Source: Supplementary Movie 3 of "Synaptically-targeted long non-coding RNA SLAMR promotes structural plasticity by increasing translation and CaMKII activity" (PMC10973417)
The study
The authors study SLAMR, a long non-coding RNA found in mouse hippocampus, and test how it behaves in neurons and whether it matters for synapses and memory.

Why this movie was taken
It is part of the basic description of SLAMR in living dendrites, here imaged together with a spine marker. Primary rat hippocampal neurons, 15 days in culture, express SLAMR tagged with 32 MS2 hairpin loops plus the MS2 coat protein fused to GFP (MCP, green), which binds the loops so that tagged RNA appears as green granules. PSD95-mCherry (red) labels postsynaptic sites and is used to mark dendritic spines. No stimulation or knockdown is described. Two panels, each labelled MCP:MS2-SLAMR, show two example dendrite stretches (top and bottom) under the same condition. Spinning disc confocal, about 1 frame per second; recordings lasted about 5 min. Playback is 30x real time. Each dendrite stretch is 100 µm long. No clock or scale bar is visible; which end faces the cell body is not stated for the movie.

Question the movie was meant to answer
How do the green granules behave over time along the dendrite, and in relation to the red PSD95 spots?

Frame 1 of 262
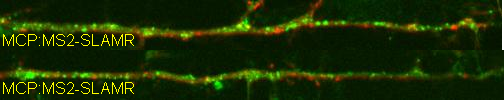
These two stretches of hippocampal dendrite already carry SLAMR far from where it was transcribed: MCP-GFP marks many closely spaced granules along both shafts. RNA leaves the nucleus packed with proteins, and in other dendritic RNAs such granules ride microtubules on kinesin and dynein, alternating between directed runs, reversals and long pauses. Dendritic microtubules in mammalian neurons have mixed polarity, so runs in either direction are possible. PSD95-mCherry marks the scaffold beneath excitatory synapses, most of which sit on spines.

The experiment asks whether SLAMR granules travel, how far, and whether they stop near postsynaptic sites. At this point the granules are unevenly spread: some stand alone, others crowd together, including where side branches leave the upper dendrite. PSD95 appears partly as spots and partly as signal along the shaft, often beside or overlapping SLAMR. At this resolution overlap shows proximity, not binding, and a bright granule may hold several RNAs.

A large MCP-rich body with little PSD95 lies against the lower dendrite. It could be a protrusion packed with RNA, an MCP-GFP aggregate or part of a neighbouring process. One frame cannot separate moving granules from anchored ones; that needs the following frames.

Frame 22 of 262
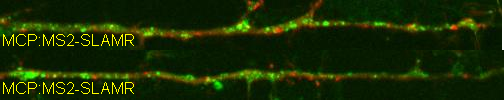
Most SLAMR granules are held in place over these roughly 20 seconds, but transport along the upper dendrite is already visible. One small granule runs about 7 µm toward the first branch point in 13 seconds, then halts a few microns short of it. Its speed, near 0.5 µm/s, is too steady and directed for diffusion of a large RNA-protein particle, so a motor on microtubules is the likely cause; in the same kind of neuron, beta-actin RNA granules run at about 1 µm/s between rests (PMC10946522).

Just past the second branch point, a bright granule leaves its site after about 10 seconds and merges into its neighbour 1.4 µm away. The neighbour gains a little signal at that time, which fits a meeting better than bleaching or dispersal, although weaker MCP signal stays behind at the first site.

The branch-point clusters, the MCP-rich body beside the lower dendrite and the PSD95 sites stay put. Moving granules carry a faint copy of themselves in the PSD95 channel, probably bleed-through, so overlap with PSD95 is weak evidence of contact. Granules rest both beside and away from PSD95, so a pause alone does not indicate synaptic capture.

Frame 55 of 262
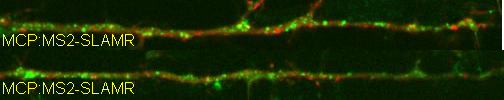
SLAMR granules now move both ways along the upper dendrite, past many that stay anchored. The bright granule that had merged with its neighbour beyond the second branch point, or one like it, emerges on the other side about 5 seconds into the interval. It advances about 2.5 µm in 20 seconds and joins the next resident granule. The residents do not shift, so this is not drift of the shaft; probably the granule switches between motor steps and brief captures at occupied sites.

A small granule leaves the first branch point toward the second at about 0.5 µm/s, perhaps the one that stopped short of that branch earlier. Another advances about 6 µm toward the first branch point from the side of the labelled end. Nearer the far end, a faint one moves the opposite way, so both directions are used along one dendrite, as expected if both motors or both microtubule polarities are available.

In the lower dendrite, a granule that had sat still for at least 29 seconds departs within a second as a fast smear, at roughly 2 µm/s: long rest does not mean permanent anchoring. The MCP-rich body shrinks and loses about a quarter of its signal, more than the shaft does, which fits a deformable process or one tilting out of focus. PSD95 sites stay fixed.

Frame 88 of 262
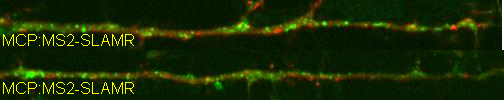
A SLAMR granule makes a sustained run along the upper dendrite: it appears near the labelled end about 9 seconds into the interval and covers about 10 µm toward the first branch point by its end, at roughly 0.4 to 0.5 µm/s. It passes resident granules without stopping for long, which fits a motor-driven particle on its own track. A fainter granule travels the other way from beyond the second branch-free stretch toward the first branch point, so traffic is two-way. The bright granule past the second branch point only creeps, by less than 1 µm.

In the lower dendrite, one granule leaves its place and moves about 6 µm toward the dense SLAMR store in 10 seconds, then settles well short of it. Near the MCP-rich body, another rests about 26 seconds, steps about 1.6 µm within two seconds and rests again. Such rest, step and rest behaviour is typical of dendritic RNA granules in other work (PMC6639396).

The store itself holds its place. Small granules at the base of the neighbouring side protrusion fade, its flanking granule stays beside a PSD95 patch, and a link of MCP signal forms between that granule and the core by the end. The PSD95 patch does not move. Most granules still rest, but the mobile minority is now clear.

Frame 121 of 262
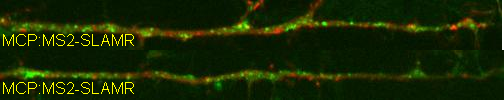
At a side protrusion on the far part of the lower dendrite, a travelling SLAMR granule visits the base and moves on. It enters from one side, is brightest at the base about 20 seconds into the interval, then leaves along the shaft toward the dense store, having moved about 2.5 µm at 0.1 to 0.2 µm/s. It stays on the shaft side and is not seen in the protrusion. Slow passage at such a base might reflect local obstacles: in other work, actin patches at spine bases hold up dendritic lysosomes (PMC6669925). The movie does not report actin.

In the upper dendrite, the granule from the labelled end passes a bright anchored one and parks about 5 µm farther on. Another leaves a long pause and heads for the first branch point at about 0.35 µm/s, and a third moves the opposite way, from between the branches toward the first. One bright granule past the second branch point is anchored, while its companion creeps 1 µm onward.

At the store, the granule beyond the PSD95 patch leaves its site; a faint streak suggests that it moved about 2.5 µm past the patch to the granule flanking the core. MCP signal then spreads through the gap between that granule and the core. Arrival of RNA at the store is possible, but the streak is weak and the store's edge also flickers.

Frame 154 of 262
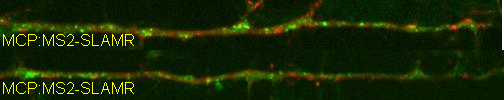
Two SLAMR granules pass each other in opposite directions on the upper shaft, about 1 to 3 seconds into this interval. One continues toward the first branch point and reaches its edge; the other travels about 7 µm away from it in 20 seconds. Passing without either stopping shows that one stretch of dendrite carries traffic both ways at once, as expected where opposed motors or mixed-polarity microtubules are available. The granule parked nearer the labelled end also resumes its run, covering about 6 µm.

In the lower dendrite, the granule that left the side protrusion runs about 3 µm toward the dense store in 5 seconds, waits about 8 seconds, then reverses and returns past its starting place at close to 0.9 µm/s. Such a reversal probably means that the other motor type took over, or that the granule changed microtubule.

Another lower granule, at rest for nearly a minute, runs about 4.5 µm in 5 seconds and stops on a bright PSD95 spot, where MCP signal rises. This is a stop beside a postsynaptic site; entry into a spine is not resolved.

The dense store keeps its core while its edge loosens and re-forms within 2 to 3 µm. Past the second branch point, one granule is anchored but its companion moves about 2 µm before slowing, so bright granules are not all tethered.

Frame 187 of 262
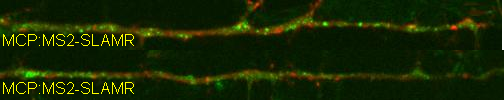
SLAMR's stop at the PSD95 spot in the lower dendrite ends: after about 36 seconds there, MCP signal at the spot drops by about a quarter within 4 seconds while the PSD95 stays, and a faint granule appears to move off toward the dense store. The visit was therefore transient, more like a stop on a patrol than stable capture; other dendritic RNA also docks near PSD95 and leaves again (PMC6639396).

The granule that had reversed continues past the side protrusion toward the far end at about 1 µm/s. Near the end of the interval a granule comes back from that end, perhaps the same one. A small granule also emerges on the far side of the store and runs 5 µm away in 5 seconds. It could have come from the store or passed through it.

In the upper dendrite, one granule works through the first branch-point cluster, leaves it after about 20 seconds and heads for the second branch, so the branch point delays it without trapping it. Another resumes its advance toward the first branch, and one starts in the opposite direction. The two prominent granules past the second branch point hold position within about half a micron. The store keeps its core, with the same small changes at its edge.

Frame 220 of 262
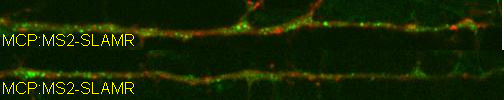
A SLAMR granule now makes the longest clear run, in the lower dendrite. It leaves the side protrusion about 10 seconds into the interval and covers about 21 µm toward the dense store by the end, averaging 0.9 µm/s and briefly reaching about 1.3 µm/s. It passes several resident granules and PSD95 sites without stopping. This speed is close to motor-driven runs of other dendritic RNAs (about 1 µm/s, PMC10946522), and diffusion would not carry a particle so far in one direction.

In the upper dendrite, one granule advances about 3.5 µm toward the first branch point while another moves the opposite way across the same stretch. A third, beyond that branch, reaches a resident granule and stops there. The two granules past the second branch point and the main PSD95 sites stay put.

The MCP-rich body beside the lower dendrite, already down to about two-fifths of its first brightness, loses nearly half of what remains and ends as a faint patch. The shaft fades far less over the same time, so bleaching alone does not explain it; a process thinning or leaving focus is likely. A small granule where it meets the shaft persists, and no granules stream out of it. The store keeps its core and its edge still loosens and rejoins.

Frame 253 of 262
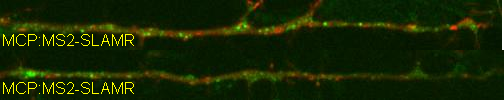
The fast SLAMR granule in the lower dendrite ends its run. In the first 13 seconds it covers another 7 µm or so, slowing as it reaches the swelling beyond the MCP-rich body, then barely advances and becomes hard to tell from the residents there. Its whole traced run was about 28 µm in 36 seconds. It stopped in the shaft, at a place that already held granules, which suggests that occupied sites offer tethers or opposing motors; with one case this is a guess.

In the upper dendrite, a granule that had been advancing toward the first branch point pauses among residents, a faint one runs about 3.5 µm away from that branch in 6 seconds, and one between the branches steps back by about 1.5 µm. Meanwhile the two prominent granules past the second branch point and the main PSD95 sites hold position. Resting and moving granules therefore share the shaft at the same time.

The dense store keeps its core; the granule beside it and the one beyond the PSD95 patch brighten and dim in place, as loose tethering or small focus changes would produce. The MCP-rich body stays faint while the small granule at its junction with the shaft persists, so RNA on the shaft is not lost along with it. Nothing is seen entering a spine.

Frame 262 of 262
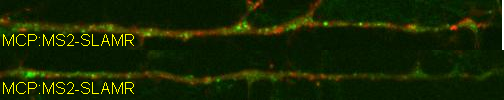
SLAMR's overall distribution does not change in these last 9 or so seconds, and no new long run stands out. The dense store in the lower dendrite keeps its core, and the small MCP granule beside it alternates between a separate spot and a shoulder joined to the core. This matches its earlier flicker, so I would not count it as exchange of RNA.

In the upper dendrite, the two prominent granules past the second branch point rest, but with different histories. One has been there since the start, while the other travelled there, moving about 8 µm over the first two and a half minutes and resting since. An anchored granule can thus be one that recently moved, which favours reversible tethering, perhaps to cytoskeleton or a larger RNA-protein assembly, over a separate immobile class. The movie does not identify the tether.

The main PSD95 sites are also in place. Across the recording, granules stopped both beside and away from PSD95, one stayed on a PSD95 spot for about 36 seconds and left, and none was followed into a spine. Several runs could be followed in both directions, mostly at 0.2 to 0.9 µm/s; which way is outward remains unstated.

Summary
SLAMR leaves the nucleus and reaches dendrites, where MCP-GFP shows it as many granules along both shafts. In the authors' companion movies, MCP alone stays diffuse, without travelling spots, so the granules depend on the tagged RNA. At any moment most granules rest: the upper branch-point clusters and the lower dendrite's dense store remain for the full 4 min 20 s.

A mobile minority travels past them. In the upper dendrite, single granules run 5 to 15 µm at about 0.2 to 0.6 µm/s, some toward and some away from the first branch point, and two pass each other near 123 s. One bright granule past the second branch point moves about 8 µm by about 150 s, then rests to the end beside one that never left. In the lower dendrite, a granule leaves a side-protrusion base, runs 3 µm, waits and reverses (about 110–162 s). Another rests on a PSD95 spot from about 140 to 176 s and departs. A later one runs about 28 µm in 36 s (197–233 s). The store's edge flickers within a few microns throughout. The main PSD95 sites stay put, and both signals fade gradually, probably partly from bleaching.

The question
The movie answers this well for movement along the shaft. SLAMR granules alternate between rests of seconds to minutes and directed runs, reaching about 0.9 µm/s over the longest run, with traffic both ways and reversals. Beta-actin RNA granules also run both ways at about 1 µm/s between rests (PMC10946522). Motors on microtubules are the likely cause, though this movie does not perturb them. Side branches on the upper dendrite lean toward one end, probably the outer one, but which way is outward is not stated, and crowding prevents an exact mobile fraction.

For PSD95 the answer is partial. Granules rest beside, over and away from it, and runs pass PSD95 sites without stopping. The clearest visit, about 36 s, ended in departure, resembling transient docking of other dendritic RNA near synapses (PMC6639396). Moving granules leave a faint copy in the PSD95 channel, so overlap is weak evidence of contact. I saw no granule enter a spine.

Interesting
First, resting and moving granules are interchangeable, at least in some cases: a granule still for half a minute leaves within a second, and a traveller becomes a long-term resident. This favours reversible tethers over a separate immobile class. Confidence is high for the switches, low for the mechanism. Longer tracking with microtubule or actin drugs would test it.

Second, the upper branch points hold dense SLAMR clusters, yet granules get through; one works its way past the first in about 30 s. Branch points may slow traffic where tracks diverge, or simply contain more cytoplasm. Confidence is low with two branches. Comparing dwell times at many branches, with a volume-filling dye, would separate these.

Third, the MCP-rich body beside the lower dendrite fades steadily to about 15% of its starting signal, while the nearby shaft keeps roughly 40 to 45% and a small granule at the junction persists. A process that thinned or left focus is more likely than RNA release, and no granules were seen streaming out. Confidence in the loss is high, in its cause low. A membrane marker, z-stacks and in situ hybridization for SLAMR would help identify it.

